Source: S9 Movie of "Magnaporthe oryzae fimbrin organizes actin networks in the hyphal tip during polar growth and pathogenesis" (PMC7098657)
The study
The authors delete or silence MoFim1, the fungus's single fimbrin gene (fimbrin is an actin cross-linking protein), and use live-cell imaging to examine actin, vesicle transport, hyphal growth and infection of rice.

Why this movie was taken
It is one of a set in which proteins of the secretory pathway are tagged with GFP and compared between strains. Here the protein is Snc1, a putative vesicle-bound v-SNARE, fused to GFP (green) and driven by its own promoter, so green is taken to report Snc1-labelled vesicles. Top panel: a wild-type (WT) hypha. Bottom panel: a hypha of the MoFim1 knockout mutant (Mofim1). In both, the hyphal tip points right. Imaging was on a Zeiss LSM880 confocal with Airyscan detector. The printed clock (min:s) runs from 0 to 12:58 over 40 frames, about 20 s apart if evenly spaced. Scale bar 5 µm.

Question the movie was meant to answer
Where is Snc1-GFP in the hypha and how does it move over time, and is this the same or different with and without MoFim1?

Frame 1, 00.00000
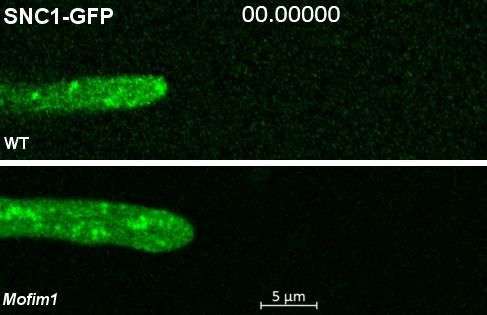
A hypha grows by extending its tip. Secretory vesicles bring membrane and wall-building enzymes forward, and in other filamentous fungi microtubules carry them over long distances, actin and myosin handle delivery near the tip, and many vesicles gather at the apex (the Spitzenkörper) before fusing. Snc1, as a v-SNARE on the vesicle, pairs with plasma-membrane SNAREs to drive that fusion. In yeast and Aspergillus it is then retrieved by endocytosis at actin patches, often in a collar just behind the apex, and recycled through endosomes and Golgi. Fimbrin cross-links actin in those patches and in cables, so its loss could disturb delivery, retrieval or both.

At the start, the wild-type hypha already looks polarised: Snc1-GFP is stronger in the last several micrometres and brightest at the extreme apex, with a few puncta farther back that are probably endosomes or Golgi. The Mofim1 hypha has no such apical peak; Snc1 lies in a diffuse pool and in many clusters along the shaft, the most forward large one about 5 µm behind the tip. The noisier wild-type background suggests different display scaling, so I compare distribution, not amount. One frame cannot show whether either tip is growing or whether the mutant's clusters move.

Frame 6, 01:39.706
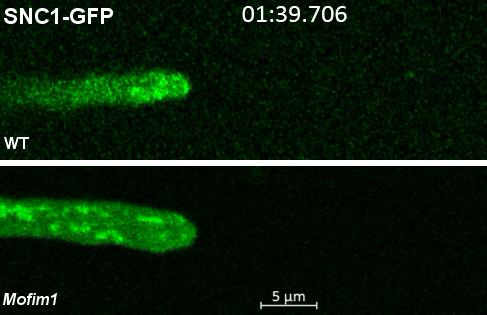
The wild-type hypha is growing steadily and keeping its Snc1 pool at the moving front. Its tip gains about 2 µm in 100 s (roughly 1.2 µm/min), and the Snc1-rich zone advances with it while older flank regions dim. A zone that travels with the tip needs continual renewal, so vesicle arrival and probably Snc1 retrieval behind the apex are keeping pace with fusion; drift out of focus could add to the dimming. Puncta farther back change within 20 s, too fast to track at this interval.

The Mofim1 tip extends only about 0.3 µm and still gathers no apical cap. Its clusters are not frozen: the foremost large one, if it is the same body throughout, stretches into a rod and its centre shifts about 1 µm forward. Smaller bodies gather about 2.4 µm behind the apex at 0:39 and 0:59 and are gone by 1:19, so Snc1 membranes already come near the growth site without staying. Transport is therefore not wholly stopped; Snc1 probably fails to be concentrated or retained at the apex. Slow growth could be a cause or a consequence, and this is one hypha per strain.

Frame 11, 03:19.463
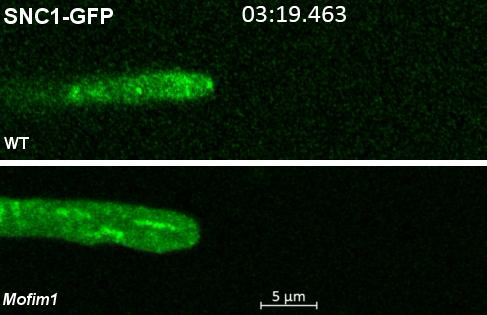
The wild-type hypha keeps growing at the same pace, and its secretory system moves forward with it. The tip gains another 2 µm or so (about 1.3 µm/min), with Snc1 still richest in the last several micrometres. The extreme apical spot comes and goes: from 2:19 to 2:59 it is outshone by patches about 2.5–3.5 µm back, and it is distinct again by 3:19, perhaps as vesicles gather and fuse, though noise and focus contribute. A group of puncta stays about 12 µm behind the advancing tip, so these probable Golgi or endosomes, if the same group throughout, are keeping pace.

The Mofim1 tip adds only about 0.2 µm. Its foremost cluster bends, thickens, then draws out into a rod nearly 4 µm long whose leading end lies about 2 µm from the apex, while its centre advances about 0.4 µm, slowly but ahead of growth. Small bodies appear within 1 µm of the apex at 2:19 and 2:39 and are gone by 3:19. Rounded clusters farther back give way to fewer, more elongated ones. Snc1 membranes thus remain mobile and reach the tip without feeding an apical pool; the rods could be tubular endosomes or vesicles lined up on cytoskeletal tracks, which this marker cannot distinguish.

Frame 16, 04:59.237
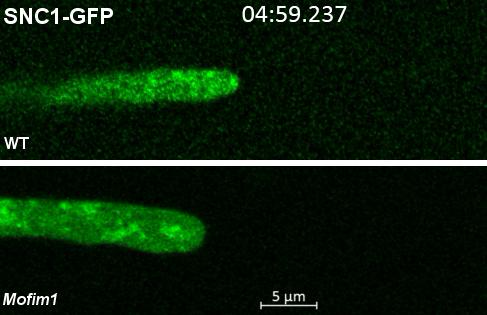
The wild-type hypha keeps extending at about 1.3 µm/min, adding another 2.2 µm, and its Snc1-rich zone is again re-formed behind the new tip. The extreme apical spot is weak at 3:39 and 3:59 and is back by 4:39; the puncta about 12 µm back lose definition over the same frames. The whole rear of the hypha dims and then brightens with them, so both losses are probably partly focus rather than changes in vesicle supply, and the fate of those puncta is unknown. The broad subapical reservoir is the steadier feature.

The Mofim1 tip gains about 0.5 µm, but its Snc1 bodies move farther. The foremost rod branches, curves into an arc, then becomes a compact body by 4:19, and its centre advances about 1.6 µm to lie roughly 3 µm behind the tip. The cluster behind it also shifts about 1 µm forward, stays compact, breaks into puncta at 4:39, then re-forms as bent strands. Two bodies outrunning growth together suggests tip-directed transport or cytoplasmic flow still works. Their remodelling fits flexible endosomal membranes, or vesicles regrouping on moving tracks, better than fixed aggregates, though rotation through the focal plane could contribute. Snc1 membranes thus approach the mutant apex without forming an apical pool.

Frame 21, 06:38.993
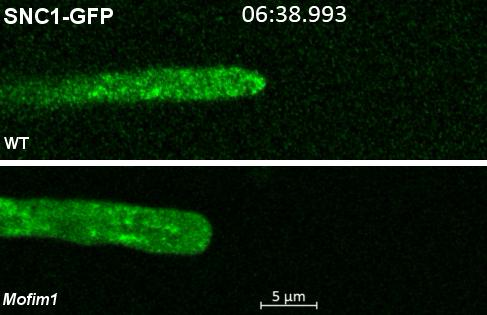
The wild-type hypha continues to deliver membrane to a narrow growth site, adding about 2.4 µm (1.4 µm/min) with its Snc1-rich zone renewed behind the apex. Its apical spot weakens at 5:19 and returns, ending as a few puncta at the tip. From 5:39 to 6:19 a punctum on one flank holds about 6 µm behind the advancing tip, then is lost. This could be one endosome or Golgi body moving with growth, or different bodies passing through focus.

The Mofim1 tip gains about 0.6 µm (0.4 µm/min), more than in any earlier interval, and its front widens from about 3.0 to 3.5 µm, still without an apical Snc1 peak. Some exocytosis must support extension without a visible pool, and the broader, blunter apex may reflect less focused fusion. The spurt follows the arrival of the foremost Snc1 body, whose leading edge lies only 1–2 µm from the apex at 5:19 and 5:39, so it may have supplied membrane; one coincidence cannot show this. That body opens into bent strands, blurs, and gives way to fine puncta and short rods. About 13 µm back, a round Snc1-poor zone, probably a nucleus or vacuole, becomes clear by 5:59. This reversible clustering argues against fixed aggregates; probably Snc1 membranes keep regrouping while apical concentration or recycling fails.

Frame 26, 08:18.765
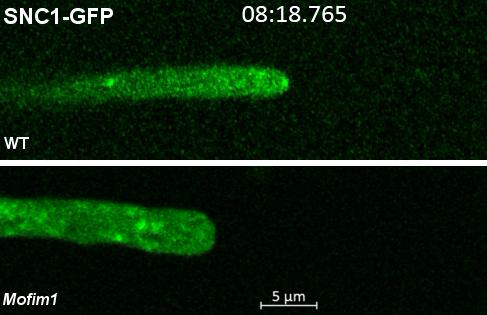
The wild-type hypha still matches Snc1 supply to growth: its tip gains about 2.1 µm (1.3 µm/min), and Snc1 stays richest in the last several micrometres. The extreme apical spot softens around 7:18, recovers by 7:38 and is strongest at 7:58, consistent with a small vesicle pool being drawn down and refilled, though noise could exaggerate this. About 16 µm back, a distinct punctum appears by 7:58 and lies about 0.7 µm farther forward at 8:18. If it is one body, probably an endosome or Golgi element, it briefly outpaces the tip.

The Mofim1 tip adds only about 0.2 µm, so its faster previous interval was not a lasting acceleration. A bright body about 4 µm behind the apex at 6:58 is lost; bent strands form farther back, then give way to compact bodies by 8:18, mostly 5 µm or more from the tip. Only small puncta, along one flank at 7:18–7:58, lie within about 2 µm of the apex. The larger Snc1 membranes thus come near the apex without staying, which fits failed apical capture or recycling better than arrested motion.

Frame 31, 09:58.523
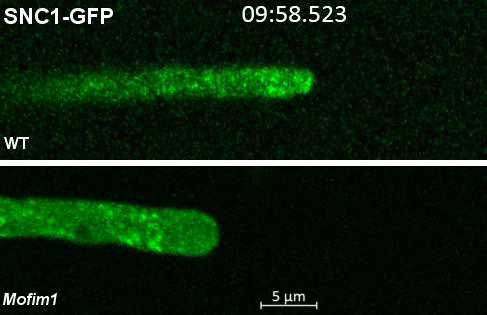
The wild-type hypha keeps growing at about 1.3 µm/min (2.2 µm gained) and still renews its Snc1 pool at the front. From 8:58, bright patches recur about 2.5–4 µm behind the moving tip, as they did around 1:39, 2:59 and 3:39, while a smaller signal remains at the apex. Patches re-forming near a fixed distance from a growing tip could be recycling endosomes, or Snc1 taken back in at an endocytic collar; vesicles queuing for delivery are also possible. The punctum about 16 µm back keeps moving forward at about 2 µm/min, roughly one and a half times tip speed, until it fades after 8:58. That net pace is far slower than the motor-driven endosome runs known in other fungi, suggesting a Golgi element or slow drift.

The Mofim1 tip adds only 0.3 µm. Its compact bodies become strands and finally a crowd of fine puncta, which stops about 5 µm short of the apex. Beyond that, Snc1 is diffuse apart from faint small puncta close to the tip at 8:58 and 9:18. The round Snc1-poor zone, probably a nucleus or vacuole, moves about 0.9 µm forward, three times as far as the tip. Internal contents therefore still advance while Snc1 membranes keep dividing and regrouping short of the growth zone.

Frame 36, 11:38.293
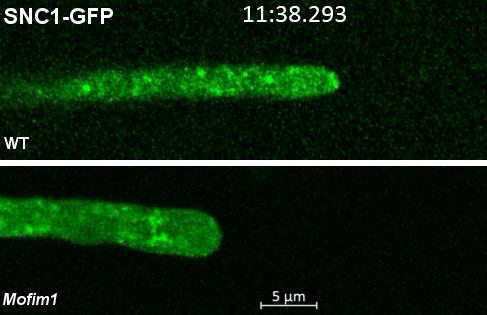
The wild-type hypha keeps its growth supplied, its tip gaining about 2.2 µm (1.3 µm/min). At 10:38 the patches about 2.5–4 µm back are clear and the apical spot weak; from 10:58 the spot is distinct and scattered puncta appear along the hypha. The rear brightens within that single 20 s step by far more than the tip, as when a hypha comes back into focus, so the new puncta and the loss of the patches cannot be read as Snc1 dispersing. The apical spot persists to 11:38, as expected if vesicles are gathering before fusion. A punctum about 22 µm back stays almost still from 11:18 to 11:38 as the tip moves on, so this probable Golgi or endosome is not keeping pace with growth.

The Mofim1 tip adds only about 0.3 µm. Its fine puncta become a hooked strand, then separate bodies, the foremost reaching about 3 µm from the apex at 11:18. By 11:38 a bent strand spans much of the hypha's width about 5 µm back. The zone in front of the bodies is therefore not closed by a firm barrier: Snc1 membranes approach the tip, but probably are not captured there.

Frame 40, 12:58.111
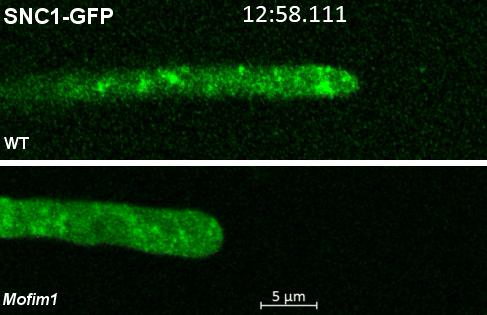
The wild-type hypha keeps growing at about 1.3 µm/min (1.7 µm gained), while Snc1 concentrates just behind its apex. Patches lie on both flanks about 3–4.5 µm back by 12:18, then one dominates as the apical spot weakens. Paired flank patches are how an endocytic collar looks in optical section; vesicle queues remain possible. From 12:18, three puncta 17–23 µm back advance by about 1.3–2.3 µm in 40 s while the tip gains 0.8 µm, so these probable Golgi or endosomes outrun growth; one of them had stood still for the previous minute. Transport or a brief flow toward the tip would explain this.

The Mofim1 tip gains under 0.2 µm. Its bent strand breaks into puncta, and at 12:38 and 12:58 a small one lies about 1 µm from the apex, as at 2:19 and 2:39. Snc1 membranes can enter the growth zone without building a pool there. The round Snc1-poor zone behind them has moved nearly 3 µm forward since 5:59, about twice the tip's gain.

Over 13 minutes the wild type adds about 17 µm and the mutant about 2.6. Losing MoFim1 thus goes with failed apical concentration of Snc1, not arrested motion; one hypha per strain cannot separate faulty delivery, retrieval or slow growth itself.

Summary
A hypha grows where secretory vesicles fuse at its apex; Snc1 helps drive that fusion and, in other fungi, is then retrieved behind the tip and reused. The wild-type hypha sustains this polarity throughout. Its tip advances about 17 µm in 13 minutes (about 1.3 µm/min), and Snc1 stays enriched in the last several micrometres, so the pool must be continually renewed. Within it, the small apical spot weakens and returns repeatedly (distinct at 0:00, 3:19, 4:59 and 7:58), and patches recur about 2.5–5 µm back from 1:39 onward. Some of these changes, notably the fading at 3:39–3:59 and the sharpening at 10:58, coincide with brightness changes along the whole hypha and are probably partly focus.

The Mofim1 hypha gains only about 2.6 µm (0.2 µm/min) and never builds an apical peak. Its Snc1 lies in a diffuse pool and in subapical bodies that keep changing: clusters at 0:00, rods at 3:19, short rods and puncta at 6:38, a crowd of puncta at 9:58. The foremost body, if one body, advances about 3.5 µm by 5:59 while the tip gains 1.4 µm; it then disperses, and large bodies afterwards lie mostly 4–7 µm back. A round Snc1-poor zone, probably a nucleus or vacuole, moves nearly 3 µm forward from 5:59 to the end. Small bodies come within about 1 µm of the apex at 2:19–2:39 and 12:38–12:58. Movement toward the tip therefore continues, but Snc1 membranes are probably not captured, retained or recycled there.

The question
Partly answered. Snc1's location clearly differs: it is concentrated near the advancing wild-type tip but dispersed through the Mofim1 hypha without an apical pool, as 0:00, 3:19, 6:38, 9:58 and 12:58 all show. Its movement differs at the scale of the whole population, since the wild-type pool travels with the tip while mutant bodies drift forward, disperse and regroup several micrometres behind. Individual vesicle speeds and directions cannot be compared, because most puncta change within the 20 s interval. Delivery, retrieval and slow growth itself also remain entangled. In the study's growth movie, Mofim1 hyphae extend far less than wild type in an hour and the complemented strain grows again, so slow growth can be assigned to MoFim1. For Snc1 itself this movie has one hypha per strain and no complemented strain.

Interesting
1. The Mofim1 hypha shows no bright surface rim. In Aspergillus, disrupting fimbrin spreads the Snc1 homologue evenly over the cell periphery and empties it from the Spitzenkörper (PMC12422587). Here the apical pool is missing but the rim is absent too, although Sec9-GFP shows a clear rim in a Mofim1 hypha from the same study. Snc1 therefore stays mostly internal, which suggests faulty delivery or return from endosomes rather than a complete block of uptake; yeast with blocked Snc1 recycling also trap it in internal puncta (PMC5663479). Confidence is moderate; diffuse signal could hide a weak rim. Test: FM4-64 uptake, a membrane marker and an endocytosis-defective Snc1 in both strains.

2. Mutant Snc1 bodies switch between clusters, rods and puncta. They could be tubular endosomes whose scission or sorting is impaired, or vesicles aligned on tracks. MoFim1 is itself found in patches, the subapical collar and the Spitzenkörper region (PMC10803693), and the study's actin movie shows a strong apical actin cap only intermittently in the mutant, so tip capture could fail as well. The switching is clear, though focus may contribute; identity is a guess. Test: faster volume imaging with endosome, Golgi, actin and microtubule markers, plus depolymerising drugs.

3. The mutant's front is wider (about 4 µm against 2.7–3 µm) and becomes blunter, mostly between 4:59 and 6:38, when its growth briefly speeds up to about 0.4 µm/min and its foremost Snc1 body comes within 1–2 µm of the apex. Exocytosis may be spread over a broader area, and that body may have fed the spurt. The shape and timing are clear in this pair, the cause uncertain. Test: measure many hyphae, map exocyst and new wall deposition, and compare equally slow wild-type hyphae.

